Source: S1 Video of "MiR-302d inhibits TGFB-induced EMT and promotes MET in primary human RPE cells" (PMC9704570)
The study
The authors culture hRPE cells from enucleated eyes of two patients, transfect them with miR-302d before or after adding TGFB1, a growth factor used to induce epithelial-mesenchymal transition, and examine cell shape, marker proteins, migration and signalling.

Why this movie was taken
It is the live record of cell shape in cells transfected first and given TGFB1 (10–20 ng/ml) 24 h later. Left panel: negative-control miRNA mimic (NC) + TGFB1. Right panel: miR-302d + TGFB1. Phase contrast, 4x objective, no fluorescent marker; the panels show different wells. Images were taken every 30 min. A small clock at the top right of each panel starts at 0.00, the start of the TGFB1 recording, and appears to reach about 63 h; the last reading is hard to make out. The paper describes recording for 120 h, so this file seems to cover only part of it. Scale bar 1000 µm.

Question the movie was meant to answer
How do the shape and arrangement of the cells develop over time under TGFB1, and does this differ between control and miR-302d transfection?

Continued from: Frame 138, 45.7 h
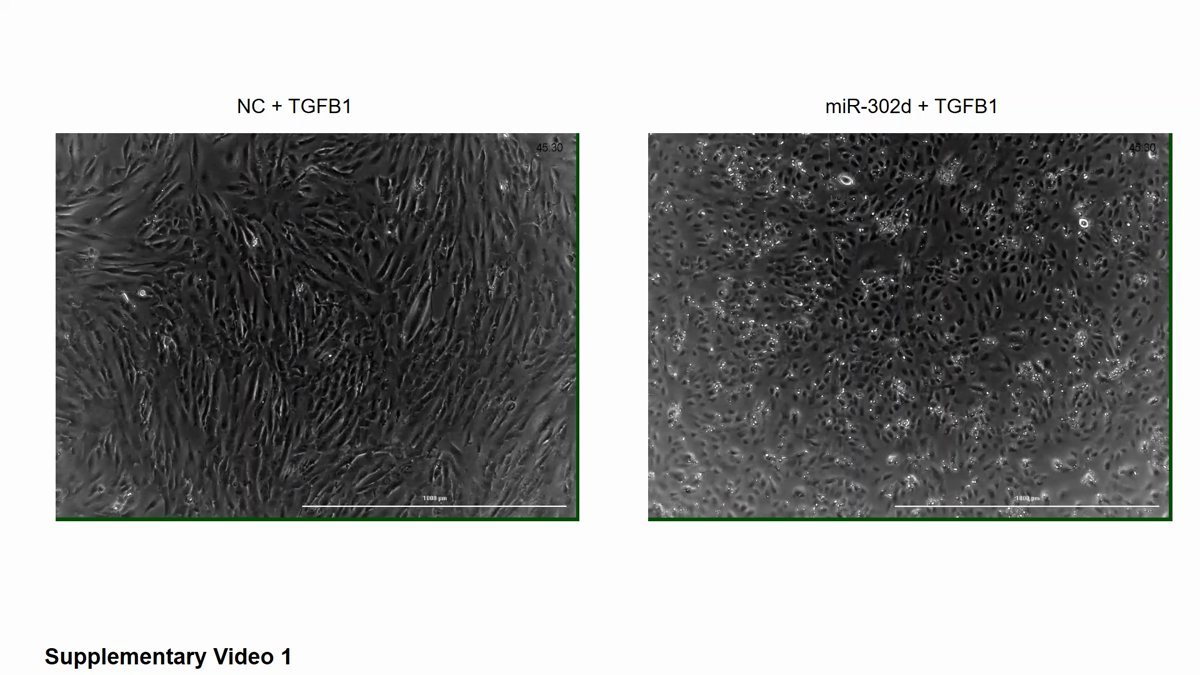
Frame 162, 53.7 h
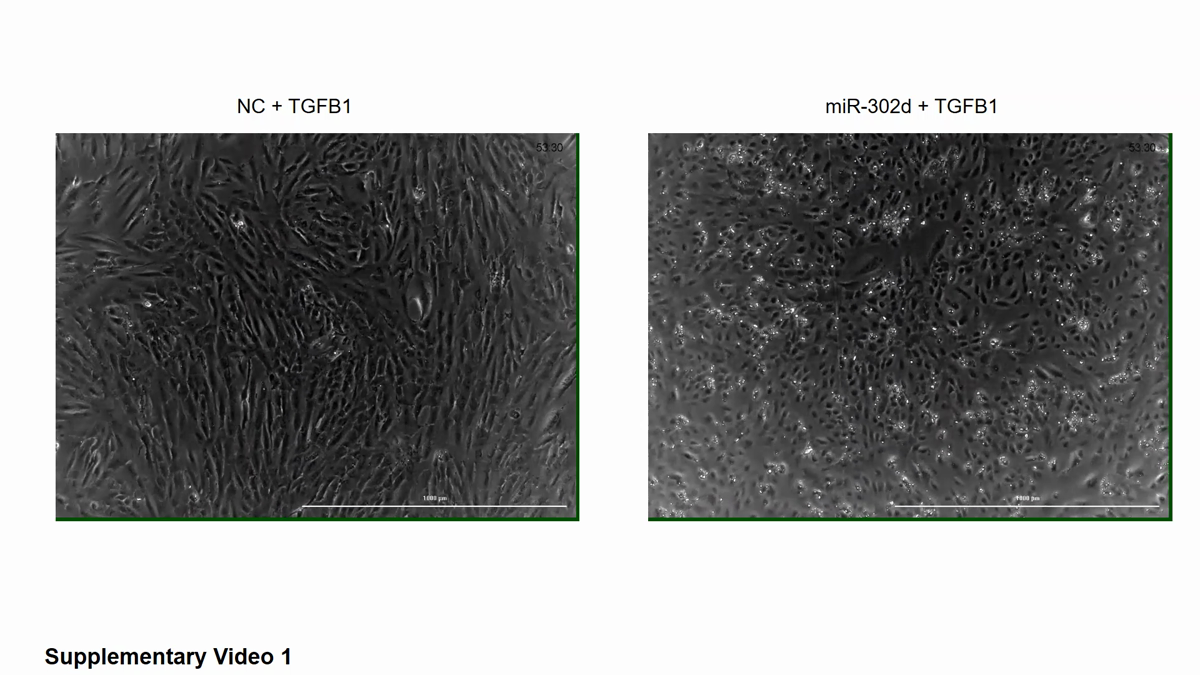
The miR-302d cells keep spreading over a thinning population instead of building spindle streams, with roughly 7% fewer visible cell centres over this interval. Smooth, thin areas beside the flat cell enlarge, most clearly from about 49.7 h, and dark cell bodies sit farther apart without obvious holes. Neighbours bend around these areas, and a few lengthen to their right, so the ability to elongate persists locally. The dark ovals are probably thick, nucleus-containing cell centres within thin cytoplasm, so "short" may partly describe cell centres, not whole outlines.

Bright-body clusters mostly persist, so clearance is slow or incomplete. Two large, rounded cells stay bright for hours before disappearing or flattening, which suggests loose attachment or stalled division rather than normal mitosis.

Control cells remain spindle-shaped and keep steep parallel rows below the centre, while curved arrays form above; field-wide alignment eases only slightly. Right of centre, the first smooth patch fades after about 50 h, and from about 52 h a second, small oval with a bright curved margin opens at the foot of the neighbouring bundle. The same group of cells therefore seems to part repeatedly, as local contraction could produce, though a flat or partly lifted cell could look the same.

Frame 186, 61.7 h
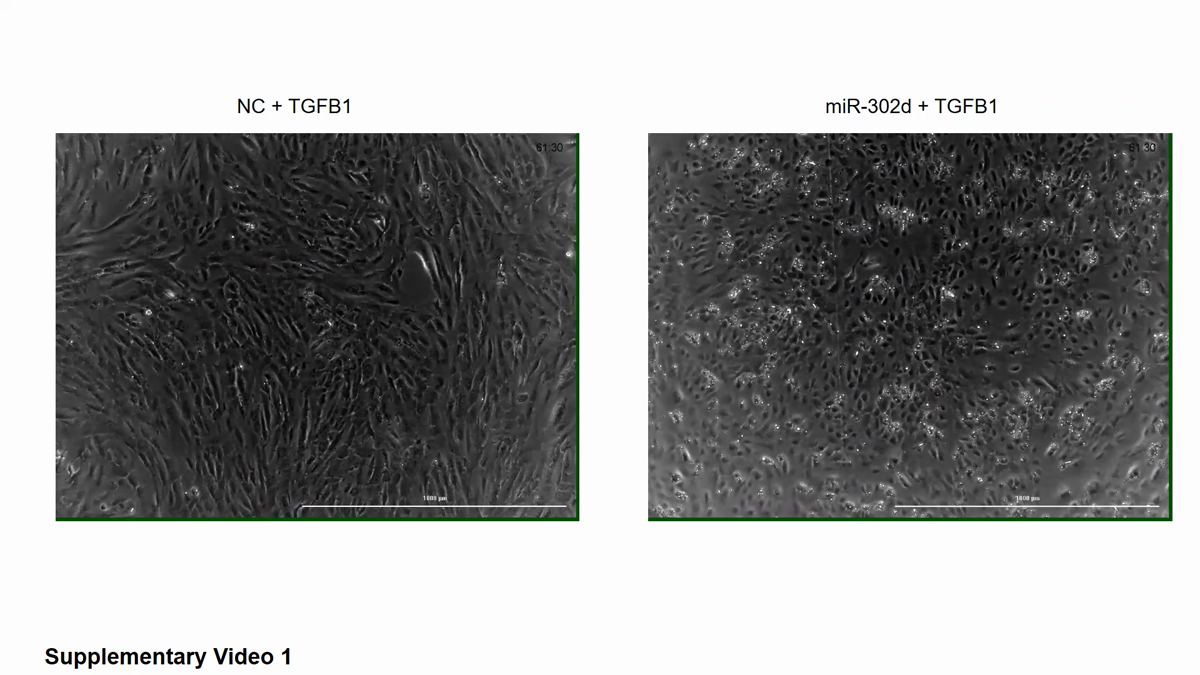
Control cells keep their spindle state while the oval patch right of centre, already open at 53.7 h, keeps growing. Cells around it bow outward, and its smooth area roughly doubles between about 57.7 and 61.7 h, leaving a lens with a sharp curved margin. Contractile stress fibres pulling between aligned cells could widen such a gap, as TGFB1-treated mesenchymal cells do elsewhere, but a very flat cell could fill it. The steep rows below loosen into more oblique arrays, and field-wide alignment eases a little further, while elongation largely persists.

The miR-302d cells remain mostly compact-bodied and form no long streams, although a few lengthen beside the flat cell's thin area. Right of centre, the spacing widens into another smooth area, suggesting continued spreading. Bright clusters largely hold their sites, which favours attached or vacuolated cells over loose debris. Two cells round up smoothly near 57.7 h. Half an hour later one has become two touching bodies, which then flatten side by side, so it divides; the other looks two-lobed before flattening and probably does too. This layer therefore still divides occasionally even as its density slowly falls.

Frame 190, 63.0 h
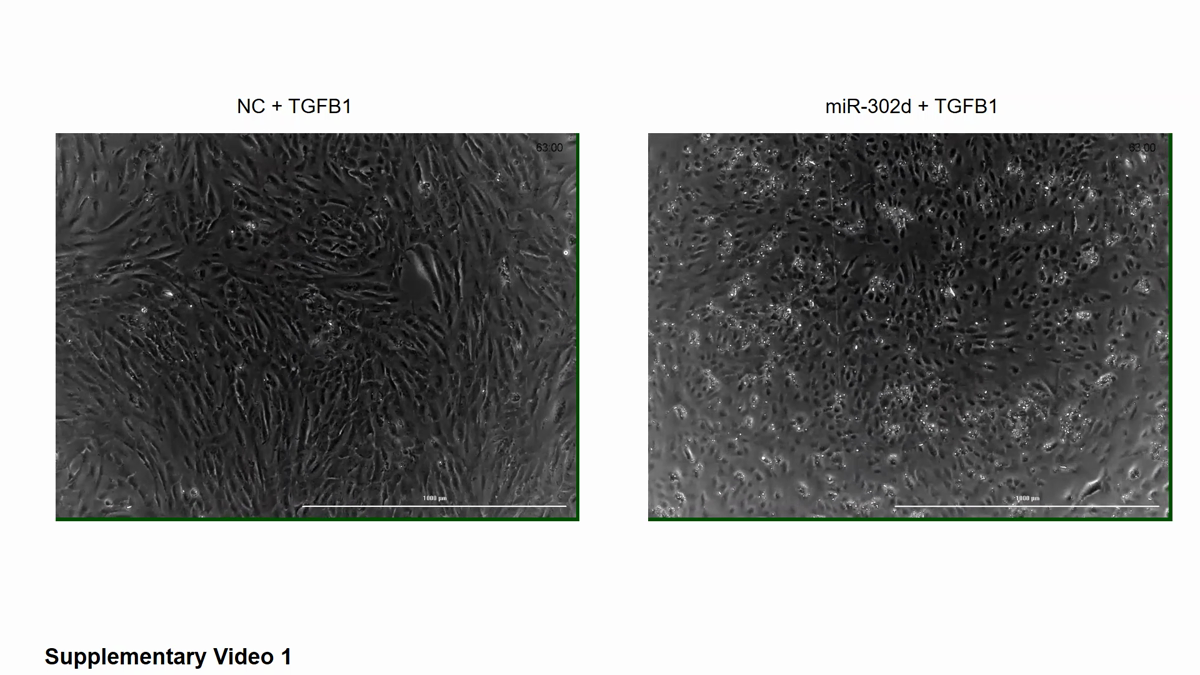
Both cultures hold the states they reached earlier, with only small local changes over these 90 minutes. Control cells remain elongated and aligned, and the lens-shaped area right of centre persists with a shifting bright margin. The pull around it is therefore sustained, or a flat or partly lifted cell occupies the site; these cannot be told apart.

Most miR-302d cells stay compact-bodied around stable bright clusters. Right of centre, a few cells beside the smooth area stretch out in parallel, and a long, bright cell becomes prominent at the lower right margin by about 62.3 h, so some cells can still take a spindle form.

Over the whole recording, miR-302d goes with less elongation and long-range order under TGFB1, as reduced receptor-SMAD signalling would predict. Unequal starting cultures and apparent cell loss remain alternatives. Without an untreated well or markers, shape alone cannot show that epithelial-mesenchymal transition was blocked, and the remaining hours up to 120 h are not seen.

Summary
Retinal pigment epithelial cells keep a polygonal sheet through junctions. In other work, TGFB1 acts through its receptors and SMAD2/3 to replace this with stress fibres, matrix and a spindle shape, and miR-302 reportedly represses TGFBR2. At 0 h neither culture was a closed sheet, and control cells were already more elongated and aligned. By 2.7 h cells in both wells had flattened and spread, probably recovering from handling, but the difference in elongation remained. From about 6–10 h control cells lengthened into streams, while miR-302d cells filled much of their large gap, divided at scattered sites and became denser until about 15 h, mostly staying compact. By 29.7 h control cells formed a nearly continuous spindle layer around a compact central patch. They kept this shape to 63 h while stream direction kept changing, and elongation and alignment eased slightly after about 48 h. Right of centre, control cells parted locally from about 41 h and again from about 52 h. In the miR-302d layer, small bright bodies accumulated from about 18 h to 40 h and gathered into lasting clusters, probably through cell death or vacuolation. Cell density then fell slowly. Survivors spread without opening obvious holes and lengthened only locally.

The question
The movie answers partly. Under TGFB1, control cells progress from loose groups to long, aligned spindles (typical length-to-width ratio about 2.3 at 0 h, 2.9 at 37.7 h and 2.6 at 63 h), whereas most miR-302d cells stay compact-bodied (about 1.8 from 0.7 h onward) without long-range order. The wells were unequal from the start, but the gap widens from 9.7 h and is plain at 29.7, 45.7 and 63.0 h. The cause is less clear: apparent cell loss was greater with miR-302d, and there is no well without TGFB1. The paper's second movie helps: in sparser wells already elongated by 4 days of TGFB1, control cells stay long while miR-302d cells shorten over about 67 h, so unequal starts and crowding alone are poorer explanations. Reduced TGFB1 signalling fits, but the miR-302 cluster also targets the contractility regulator RHOC (PMC6722449), and in ARPE-19 cells miR-302d-3p caused dedifferentiation (PMC5906557). A compact shape therefore cannot show that epithelial-mesenchymal transition was blocked. Hours 63–120 are not shown.

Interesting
1. Bright bodies accumulate mainly in the miR-302d layer from about 18 h. They could mean apoptosis, mimic toxicity, vacuolation or slow clearance of debris; miR-302d-3p mimic reduced phagocytosis without raising apoptosis in ARPE-19 cells (PMC5906557). The sparser miR-302d well of the second movie shows no comparable accumulation, so crowding may matter. I am confident of the difference, but unsure of the cause. Live caspase-3/7 and membrane-integrity dyes, with miR-302d and control mimic each with and without TGFB1, would test this.

2. The miR-302d layer gains roughly 30% more visible cell centres by 15 h, while control barely changes, and its cells round up about three times as often at 10–15 h. Some rounded cells visibly become pairs, at 11.5, 12.5 and 58 h, so division contributes; entry from outside the field may too. Confidence is moderate. A histone-H2B reporter, FUCCI or EdU, with more frequent imaging, would separate these.

3. Elongation in the miR-302d layer is local and reversible, with bands beside a very flat cell forming by 21.7 h and dispersing by about 27 h. Neighbour geometry or uneven mimic uptake could set it. The pattern is fairly clear, the mechanism a guess. Labelled mimic with a SMAD reporter, and seeding at matched densities on micropatterns, could distinguish them.

